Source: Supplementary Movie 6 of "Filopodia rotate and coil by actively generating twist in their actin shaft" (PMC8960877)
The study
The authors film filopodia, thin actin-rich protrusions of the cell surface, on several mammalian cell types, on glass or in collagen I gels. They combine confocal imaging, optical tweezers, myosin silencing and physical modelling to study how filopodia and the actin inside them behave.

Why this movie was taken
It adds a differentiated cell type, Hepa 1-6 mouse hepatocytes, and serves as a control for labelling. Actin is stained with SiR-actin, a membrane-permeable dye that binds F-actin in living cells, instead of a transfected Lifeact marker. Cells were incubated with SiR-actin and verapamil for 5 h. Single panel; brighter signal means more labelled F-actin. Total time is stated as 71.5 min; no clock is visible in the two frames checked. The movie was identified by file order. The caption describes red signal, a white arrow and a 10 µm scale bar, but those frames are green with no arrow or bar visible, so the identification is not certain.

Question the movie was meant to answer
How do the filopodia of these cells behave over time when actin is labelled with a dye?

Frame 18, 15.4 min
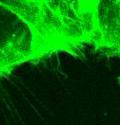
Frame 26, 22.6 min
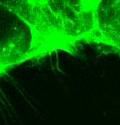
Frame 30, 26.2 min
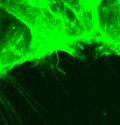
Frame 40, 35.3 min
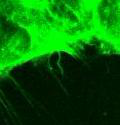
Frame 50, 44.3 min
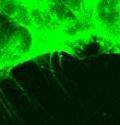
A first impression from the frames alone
A bend travels to the root at nearly steady length, condenses into a bright knot and is taken into the cortex. Seen: one bend lies progressively nearer the cell, the visible length is roughly steady from about 23 to 37 min, F-actin then brightens at the bend at 36-39 min, the knot reaches the root at 41-44 min and disappears there, and only a short stub remains by 47 min. Established: filopodial cores can flow rearward while polymerising at the tip, and twist or compression can buckle them. Inference: the bend acts as a natural mark on the core, so steady length with a moving bend would mean that flow is balanced by tip assembly. The later knot would mean that core arrives at the root faster than it is dismantled. The two-stage sequence, slow transport and then rapid collapse, goes beyond ordinary retraction. A kink slipping along a stationary core, or tilting out of plane, remains possible.

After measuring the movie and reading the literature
A kinked filopodium crumples and jams at its root
In one filopodium of one liver cell, a kink crept toward the cell while visible length stayed constant, then folded into a bright actin knot that moved quickly to the cell edge and stayed there instead of disappearing.

What is missing comes first. The cause cannot be tested in this movie: there is no bleached mark, membrane label, depth or perturbation. The full sequence is seen in one filopodium of one hepatocyte, and in none of five other movies, which were sampled rather than read through.

What is seen is clear. Below the apex of the concave edge, a filopodium carries a single bend. From 19 to 36 min the bend creeps toward the cell at 0.22 px/min. The near arm shortens and the far arm lengthens at matching rates, so visible length holds at 24.6 px with an SD of 0.8. The bend then moves four to eight times faster, folds into a Z or small loop, brightens and reaches the cell edge. Its peak rises 1.75-fold, against 1.25 to 1.32 in other filopodia, while the distal arm falls to 0.44.

The first reading was wrong at the end. The knot is not taken in. A bright node stays beside the cortex until the last frame, some 25 min later.

The best explanation is retraction by buckling: a core drawn rearward kinks, crumples and is reeled to a base that does not clear it. The attractive part, that tip assembly balances rearward flow during the slow stage, is not shown. A kink slipping along a still shaft gives the same geometry. I tried intensity patterns on the shaft as natural marks. At short intervals they shift rootward near the kink's rate, but longer intervals disagree and the kink's own brightness contaminates the profile. Summed brightness cannot prove that actin was only gathered up, because an empty box of the same size holds a large, changing background.

Partial relatives exist. In Movie 9 a buckle creeps toward the cell with a steady tip, though most of its apparent travel is a single jump. In Movie 7, with the same dye and cell type, a bright folded stub sits at a cell corner and later stretches out. In the main movie a neighbouring filopodium ends as a bright cap, but debris drifts across it.

The paper cites this movie only for rotation. Its Fig. 4d already shows a bend becoming a small loop in another cell type, and Supplementary Fig. 1 shows coiling. In pulled axonal tubes, actin build-ups drift to the base during retraction, with helical buckling. What remains new is narrow: the long constant-length prelude and the node lodged at the root, in a single natural filopodium. It is a good example of a known kind, not a new phenomenon.

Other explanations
1. Kink slipping along, or helix turning in, a still shaft: about 28% for the slow phase. For: near-fixed tip and constant length fit equally; Fig. 4d and Supplementary Fig. 1 show bends becoming coils. Against: does not by itself explain the later loss of the arm and the lasting node.
2. Folding or tilting out of plane: about 12%. For: one view, dim late arm, loop forms can be seen end-on. Against: the bright spot itself reaches the root and stays.
3. Local weakening or severing by cofilin: untestable here, can coexist; kinks occur at cofilin-rich zones in growth cones.
4. Dye, focus or brightness as the whole cause: under 5%. It explains part (x1.25-1.32 in other filopodia) but not x1.75 with a dimming distal arm.

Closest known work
Nearest: PMC13578904 (opened by keyword). In membrane tubes pulled from axons, localized actin build-ups during retraction drift toward the tube base, with frequent helical buckling as actin detaches. Same: bright build-up, buckling, rearward drift. Differs: pulled neuronal tubes. Left as new: a natural dye-labelled hepatocyte filopodium, a long constant-length prelude, and a node that stays at the root (not found in the passages read).
PMC8960877 (source, opened): bend-to-loop in Fig. 4d; no root capture seen.
PMC9068697 (opened): growth-cone filopodia kink and carry waves down a cofilin-rich base; no knot described.
PMC3605414 (not opened, abstract opening only): theory of helical bundle stability.

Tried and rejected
Drift and saturation as causes. Disappearance of the knot: rejected. General brightening as the whole cause: rejected, as part of the cause: kept. Box-summed signal as proof of conserved actin: withdrawn after the empty-box control. Shaft marks as proof of core flow: inconclusive. Movie 9 as a clean repeat: downgraded, since much of its apparent travel is one jump. First Movie 9 script failed and was rerun.

